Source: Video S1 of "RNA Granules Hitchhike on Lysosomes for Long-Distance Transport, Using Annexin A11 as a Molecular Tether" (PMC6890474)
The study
The authors use live imaging, proximity-labelling proteomics and in vitro assays to ask how RNA granules, which have no membrane, are moved over long distances in cultured cells, neurons and zebrafish.

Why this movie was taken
It compares RNA granules with different organelles in living U2OS (human osteosarcoma) cells after heat shock at 43 °C, which induces stress granules. There are three side-by-side panels. In all of them red is mCherry-G3BP1 (RNA granules) and green is Ensconsin (microtubules). White is a different organelle marker in each: LAMP1 (lysosomes) on the left, Sec61 (ER) in the middle, TOMM20 (mitochondria) on the right. The authors drew a white arrow in the left panel. Airyscan confocal imaging; the printed clock runs from 0 to 78 s over 40 frames, about 2 s apart. No scale bar is visible in the frames supplied. The exact delay after heat shock is not certain for this movie.

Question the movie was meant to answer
Do the RNA granules move, and how do their position and any movement relate to each organelle and to the microtubules?

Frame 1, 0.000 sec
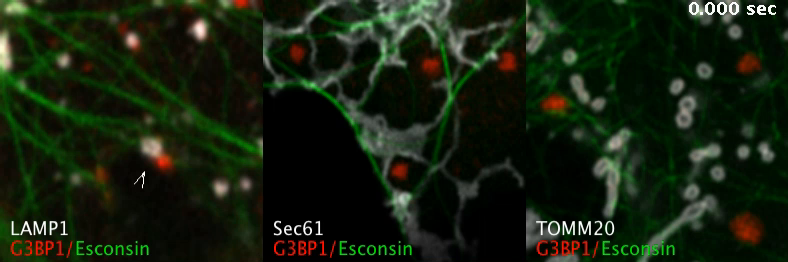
Heat shock stalls translation, and mRNAs released from ribosomes condense with G3BP1 into stress granules, assemblies of RNA and protein with no membrane. Motors normally recognise cargo through adaptors on its membrane, so a granule must either recruit motors itself, ride on another organelle or simply drift. Lysosomes are plausible carriers: in other work kinesin and dynein carry them both ways along microtubules, here marked by Ensconsin, a microtubule-binding protein. ER and mitochondria are the alternatives being compared.

The granules have already condensed in all three cells. In the LAMP1 cell, the granule at the arrow sits directly against a lysosome near a microtubule bundle, and a second granule overlaps another lysosome, while some fainter G3BP1 spots have no lysosome beside them. In the Sec61 cell, granules mostly occupy the cytoplasmic gaps of the ER network, some close to its tubules. In the TOMM20 cell, the large granules lie mostly apart from the mitochondria, many of which are short and rounded with their outer membrane seen as a ring, possibly a stress effect.

One frame shows closeness, not attachment. Crowded cytoplasm produces chance neighbours, so the test is whether a granule and an organelle travel together, turning and pausing in step.

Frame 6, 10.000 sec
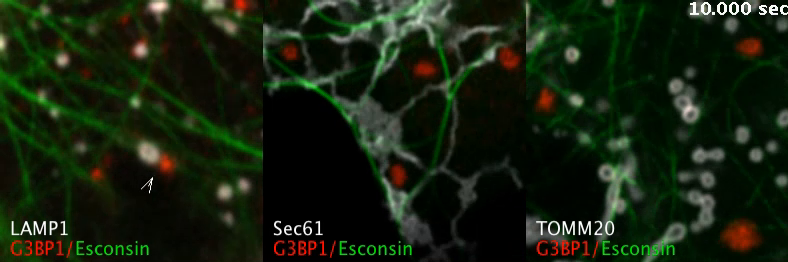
Lysosomes are holding on to granules here, but are not yet carrying the marked one anywhere. At the arrow, granule and lysosome shift only slightly and stay in contact throughout, longer than a passing brush but still compatible with two slow neighbours. The second pair, higher in the LAMP1 cell, says more: over the first 6 s the granule swings from below its lysosome round to the side without separating, as a flexible tether at the lysosome surface might allow. At 8 s G3BP1 spreads up that flank, and by 10 s it lies both at the flank and on top. The granule has therefore not simply turned farther; it may have been drawn out, or a second granule may have arrived.

Other lysosomes, including a cluster that moves into view and then disperses, move without an obvious granule, so granules are optional cargo at most.

In the Sec61 cell the ER sheet changes outline without losing area and tubules shift, while granules jostle in their gaps. In the TOMM20 cell a mitochondrion beside one granule moves off or changes shape, and the granule does not follow.

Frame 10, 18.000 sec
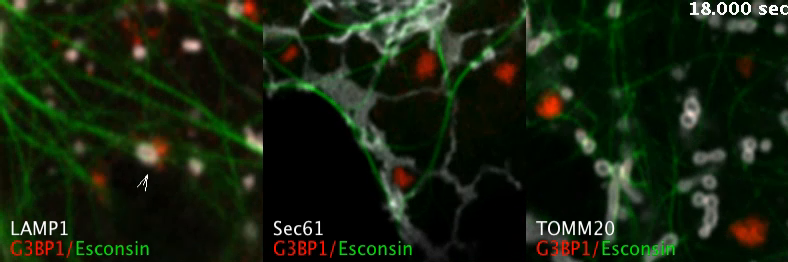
The marked granule now pivots around its lysosome, much stronger evidence of attachment than closeness alone. G3BP1 moves from the lower flank, along the side, to the upper flank in 8 s without a visible gap, while the lysosome hardly shifts. Midway it is drawn into a narrow streak against the lysosome, then becomes compact again. That suits a soft condensate held by a movable tether; a pull from the adjacent microtubules or cytoplasmic flow is possible. Still, this is reorientation, not transport. Another lysosome approaches the pair without a visible granule.

Mitochondria give the contrast. A two-lobed one touches the granule at the cell's left side at 14 s, then by 16 s what is probably the same one lies well away, and the granule stays behind. A smaller mitochondrion remains near that granule but shifts around it, so proximity can persist here too. In the Sec61 cell the ER remodels its sheet and tubules while granules only jostle locally. Changes in granule brightness probably reflect focus, not assembly.

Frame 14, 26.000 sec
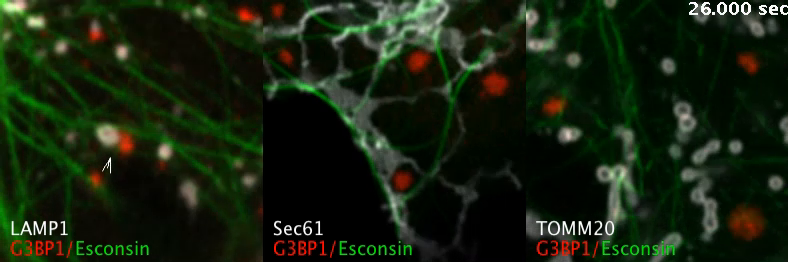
The marked lysosome and granule now begin to travel as a unit, meeting the test for co-transport. After pausing until 20 s, they move about two lysosome diameters inward, toward where the microtubules converge, uneven in pace and still in contact. The first half, up to 24 s, is their own movement, because most other lysosomes hardly shift. The second half, in the last 2 s, is less telling: most lysosomes in view shift the same way, some as far as the pair, so shared filament or cytoplasmic movement could explain most of it, although a nearby granule stays put. G3BP1 swings from the upper to the lower flank and becomes compact behind the lysosome, as expected if a motor, probably on the lysosome, pulls a flexibly tethered passenger. Direction alone cannot distinguish kinesin from dynein.

The lysosome behind them advances too, and by 26 s a faint G3BP1 speck lies under it, perhaps a second small passenger. Attachment may also be reversible: the higher lysosome loses its adjacent granule between 24 and 26 s, while G3BP1 appears against another lysosome nearby. Transfer, fusion or focus change could explain this.

In the Sec61 cell one granule shifts briefly while nearby ER tubules remodel, without clear co-travel. In the TOMM20 cell mitochondria rearrange while granules largely stay put.

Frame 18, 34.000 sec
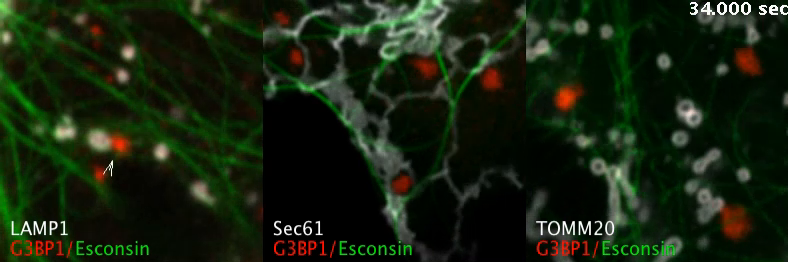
The marked lysosome and granule behave as one unit through a step, a pause and a small reversal, which strengthens the case for attachment. They barely move until 28 s, go about half a lysosome diameter farther inward by 30 s, hold, then shift by about half a diameter again by 34 s, partly back outward and partly sideways. The granule keeps contact throughout and turns from the lysosome's lower flank into line with the bundle. It trails on the inward step and leads on the return, so the link probably transmits both pull and push. Stop-and-reverse motion suits opposing motors, although the sideways part suggests that a filament also moves. The next lysosome on the bundle shifts back and forth too; the faint G3BP1 speck stays under it until 30 s and then fades, through loss or focus.

A granule-free lysosome touches the pair at 32 s. If it is the one lying ahead at 34 s, it moved opposite to the pair, arguing against simple flow.

In the Sec61 cell, ER sheet spreads toward the edge granule, which stays put. In the TOMM20 cell, the left granule brightens and broadens, probably by rising into focus, while adjacent mitochondria separate without carrying it.

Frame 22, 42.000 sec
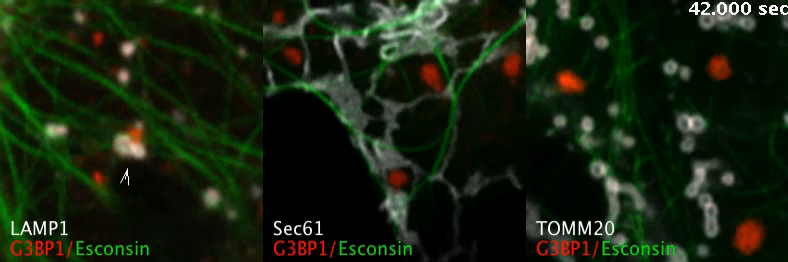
The lysosome turns round and carries its granule outward, away from where the microtubules converge, undoing much of its earlier inward travel, while other LAMP1 compartments gather around it. After a last slight inward shift until 36 s, lysosome and granule run outward together by 38 s, pause, then step outward again by 42 s, about one and a half lysosome diameters in all. The granule begins this run in front, so it is pushed rather than towed. G3BP1 pivots from the leading to the upper flank and narrows to a wedge, as a soft tethered condensate would. By 42 s the outer lysosome on the bundle has probably come in to meet the carrier, while the doublet on the inner side draws away. These opposing movements argue against shared filament or cytoplasmic drift and favour separately driven lysosomes. A small LAMP1 vesicle stays beside the granule from 36 s, so one granule may contact several lysosomes.

In the TOMM20 cell, the upper-right granule shifts by slightly more than its own width between 36 and 38 s without an accompanying mitochondrion, so mitochondria are not needed for that movement. In the Sec61 cell, one granule drifts outward as nearby tubules and microtubules rearrange; this may be shared movement, but no lysosomes are labelled to test for a carrier.

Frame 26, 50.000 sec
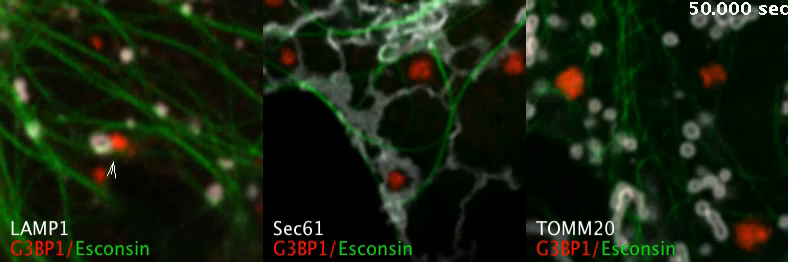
The lysosome reverses sharply inward along the bundle and takes its granule with it, the strongest test of attachment so far. After little movement until 44 s, the carrier moves inward by more than one lysosome diameter by 46 s, while nearby lysosomes shift far less or go the other way. G3BP1 swings from above it to the trailing side, holds there through 48 s, then stays in contact as both slip partly outward by 50 s. The granule is pulled one way and pushed the other, as a motor-driven lysosome with a firmly held passenger would do. A faint G3BP1 tail at 46–48 s may be condensate stretching or focus change.

The small LAMP1 vesicle beside the granule is left behind, so its earlier closeness no longer suggests a lasting second contact. The larger companion also separates, perhaps becoming the lysosome that now runs ahead onto another bundle.

In the Sec61 cell, ER closes around the edge granule by 50 s without moving it. Mitochondria rearrange in the TOMM20 cell, again without carrying granules.

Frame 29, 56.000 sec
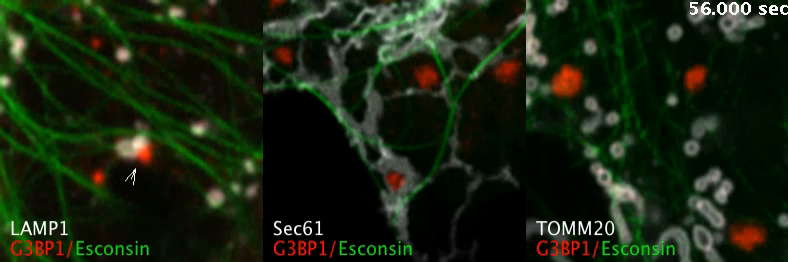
The lysosome runs outward along the bundle with the granule riding in front. Over 50–54 s the pair moves about one lysosome diameter, nearly pausing by 56 s. The granule is again pushed rather than towed: it flattens into a crescent against the lysosome at 52 s, then becomes compact at the lower front by 54 s, fitting a deformable condensate held by a link that can swivel.

A second, compact lysosome appears behind the carrier at 54 s. By 56 s it has probably overtaken the larger, ring-like carrier and now lies between carrier and granule, touching both. That would be independent movement along the same tracks, and could begin a handover, but a swap of identities between frames is possible.

In the TOMM20 cell, the upper-right granule moves almost its own width with no mitochondrion travelling alongside, again showing that mitochondria are not required. In the Sec61 cell, the ER sheet narrows and remodels while the edge granule stays enclosed and in place.

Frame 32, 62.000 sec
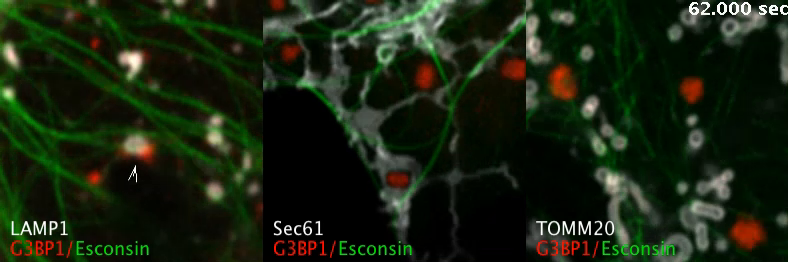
The granule stays with its original, ring-like lysosome while a competitor leaves, so the possible handover raised earlier probably did not happen. The compact lysosome remains wedged against both until 58 s. By 60 s what is probably the same one lies farther along the bundle and then runs on without G3BP1, although a small vesicle arriving nearby makes its identity uncertain. Physical contact alone is therefore probably not enough to capture a granule.

The carrier itself advances almost one diameter by 60 s, then slips partly back. The granule hardly travels: it ends up under the carrier, then off its front flank. So this is pivoting about a loose link rather than transport. A faint G3BP1 fringe on the opposite flank at 62 s could be condensate spreading or a second small granule.

In the Sec61 cell, the ER sheet and its tubules rearrange while the edge granule flattens inside its pocket without leaving. In the TOMM20 cell, mitochondria regroup around granules that only jostle or drift slightly.

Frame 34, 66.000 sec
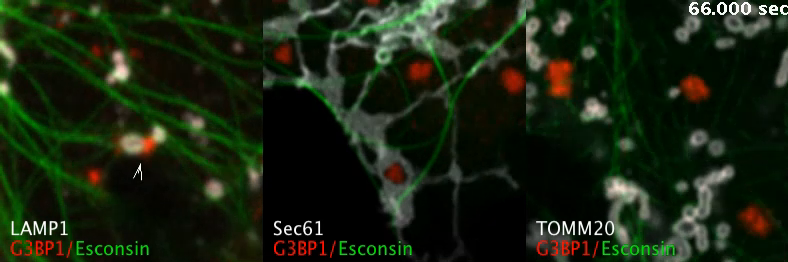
The granule stays bound to its paused lysosome while a second lysosome runs back into contact with it. By 64 s the granule has swung from the carrier's lower front into line with the bundle and become compact, and the carrier has hardly moved, so this is again pivoting on a loose link. Over the same 2 s, one lysosome of the pair ahead has probably come back more than two and a half carrier diameters along the microtubules. By 66 s it touches the granule, which sits between both lysosomes and leans slightly toward the newcomer. That could start a handover or tug-of-war, but earlier contacts did not last. The faint G3BP1 on the carrier's rear flank persists, favouring a real second patch over flicker. A nearby granule with no lysosome stays in place.

In the TOMM20 cell, the left granule becomes two-lobed, through deformation, early splitting or a focus shift; a small mitochondrion reaches the upper-right granule, which only jostles. In the Sec61 cell, the enclosed granule rounds up and shifts slightly within its ER pocket.

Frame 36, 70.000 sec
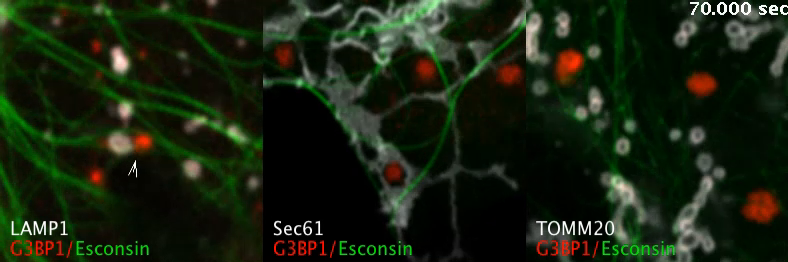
The carrier lysosome reverses again, and this time its granule lags, loading the link between them. Both barely move until 68 s. The carrier then backs up by roughly half its diameter by 70 s, while the granule follows only about half as far. A narrow dim gap, perhaps bridged by faint G3BP1, opens where they had touched. A stretched tether or drawn-out condensate would explain this, but it could equally be the start of release. A nearby granule without a lysosome stays put, so bulk flow is an unlikely cause.

The second lysosome has left by 68 s without G3BP1, so that contact was no handover either. Another lysosome appears above the carrier by 70 s.

In the TOMM20 cell, the left granule becomes more compact, favouring deformation or focus over the splitting I suggested. The small mitochondrion is no longer beside the upper-right granule, which shifts only slightly. In the Sec61 cell, ER tubules bend and the sheet reshapes, while the enclosed granule stays in its pocket.

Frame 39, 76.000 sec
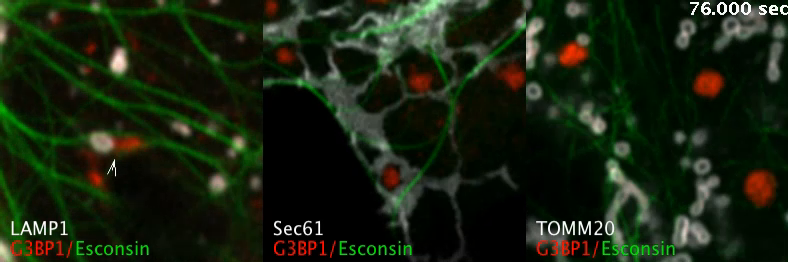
The reversing lysosome pulls its granule back along the bundle, so the gap at 70 s was probably a strained link rather than release. By 72 s G3BP1 reaches the lysosome again through a tapered neck. The carrier then barely moves until 74 s, before backing up by well over half its diameter by 76 s. The granule's near end keeps pace while its far end lags, drawing it into a streak along the microtubules. A soft condensate pulled at one attachment point against cytoplasmic drag would stretch this way, though motion during the scan may add to the length. The nearby granule without a lysosome stays put, and a lysosome farther out moves the opposite way without visible G3BP1, so flow is unlikely.

In the TOMM20 cell, the large granule at the lower right travels nearly three-quarters of its width, while mitochondria beside it move the other way, so they do not carry it. A mitochondrion meets the left granule by 72 s as both shift, but that granule later moves without matching it. In the Sec61 cell, the middle granule drifts slightly as a remodelling tubule comes alongside, while the enclosed one stays in its pocket.

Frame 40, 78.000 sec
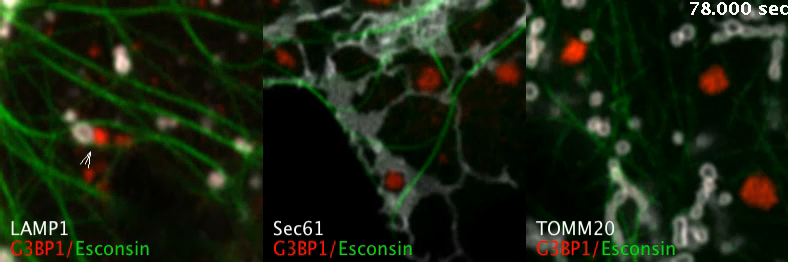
The stretched granule now resolves into two parts, and only the part touching the lysosome is carried fully. The carrier backs up by a little more than another diameter. A compact, bright G3BP1 body keeps pace against its trailing flank, while a dimmer piece lags behind on the bundle with a dark gap between. Pulling at one attachment point may have sheared the condensate. Alternatively, two granules may have been travelling together, as the second G3BP1 patch seen earlier allows, or a thin bridge may lie out of focus. The nearby lysosome-free granule shifts the same way, but only about a quarter as far. A lysosome pair on another bundle moves most of the carrier's distance, yet other lysosomes hardly shift, so this is more likely separate transport along neighbouring tracks than general drift. A small LAMP1 vesicle now touches the carrier.

In the Sec61 and TOMM20 cells, granules shift by only a fraction of their width while tubules and mitochondria rearrange. Across the movie, a lysosome is the only labelled organelle seen to carry a granule through repeated inward and outward runs. The tethering molecule and motors remain unseen.

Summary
Heat shock stalls translation, and G3BP1 condenses with the released mRNA into stress granules that have no membrane to carry motor adaptors. In the LAMP1 cell, one granule behaves as the passenger of a lysosome. It pivots around the nearly stationary lysosome without visible separation (10–18 s), then both travel about two lysosome diameters inward, toward where the microtubules converge (20–26 s); most lysosomes shift inward together in the last 2 s, so only the first half is clearly their own movement. Short steps, pauses and reversals follow. The pair returns outward by about one and a half diameters (36–42 s), goes back inward (44–46 s), runs outward again by about one and a half diameters between 50 and 66 s, then inward by about two and a half by 78 s. The granule is both pushed and pulled. It lags at 70 s, stretches at 76 s and appears as two parts at 78 s, as a soft condensate on a swivelling link might. Opposing motors on the lysosome probably drive this. Granules in the Sec61 cell mostly jostle while ER tubules rearrange. In the TOMM20 cell two granules also travel, more than two widths (34–58 s) and about one and a half widths (62–76 s), with no mitochondrion travelling along.

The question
The movie answers partly. Granules do move, and one clearly co-travels with a lysosome along microtubules: 20–24, 36–42, 44–50, 50–54 and 68–78 s show shared runs in both directions, while a nearby lysosome-free granule stays almost put. ER surrounds one granule by 50 s without transporting it. Mitochondria touch granules but move independently (14–16 s), and a granule shifts with no mitochondrion travelling beside it (36–38, 50–56 s). However, the evidence for carriage is one pair chosen by the authors, with one cell per organelle, and lysosomes are unlabelled in the other two cells. The movie cannot show how common carriage is, whether it needs lysosomes, or which tether and motors act.

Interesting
Several lysosomes touch the marked granule and leave without it (56–60, 66–68 s). Capture may need a tether present on only some lysosomes, or a free binding site on the granule. Moderately sure, since identities can swap between frames. Test: track many contacts with faster volumetric imaging, and label or deplete candidate tethers such as annexin A11, reported to link granules to lysosomes (PMC11186923).

The granule stretches, then appears as two parts (76–78 s). Lysosomal pulling might shear condensates and so control their size. Low confidence: two granules may have travelled together, or a bridge may lie out of focus. Test: image in 3D, or pull granules with optical tweezers.

ER closes around the edge granule by 50 s and remains through 78 s. It might confine the granule, or contact it to regulate splitting, as ER tubules were reported to mark where stress granules and P-bodies divide (PMC10088059). Fairly sure of the overlap, unsure of contact. Test: proximity reporters, and altering ER shape with reticulons.

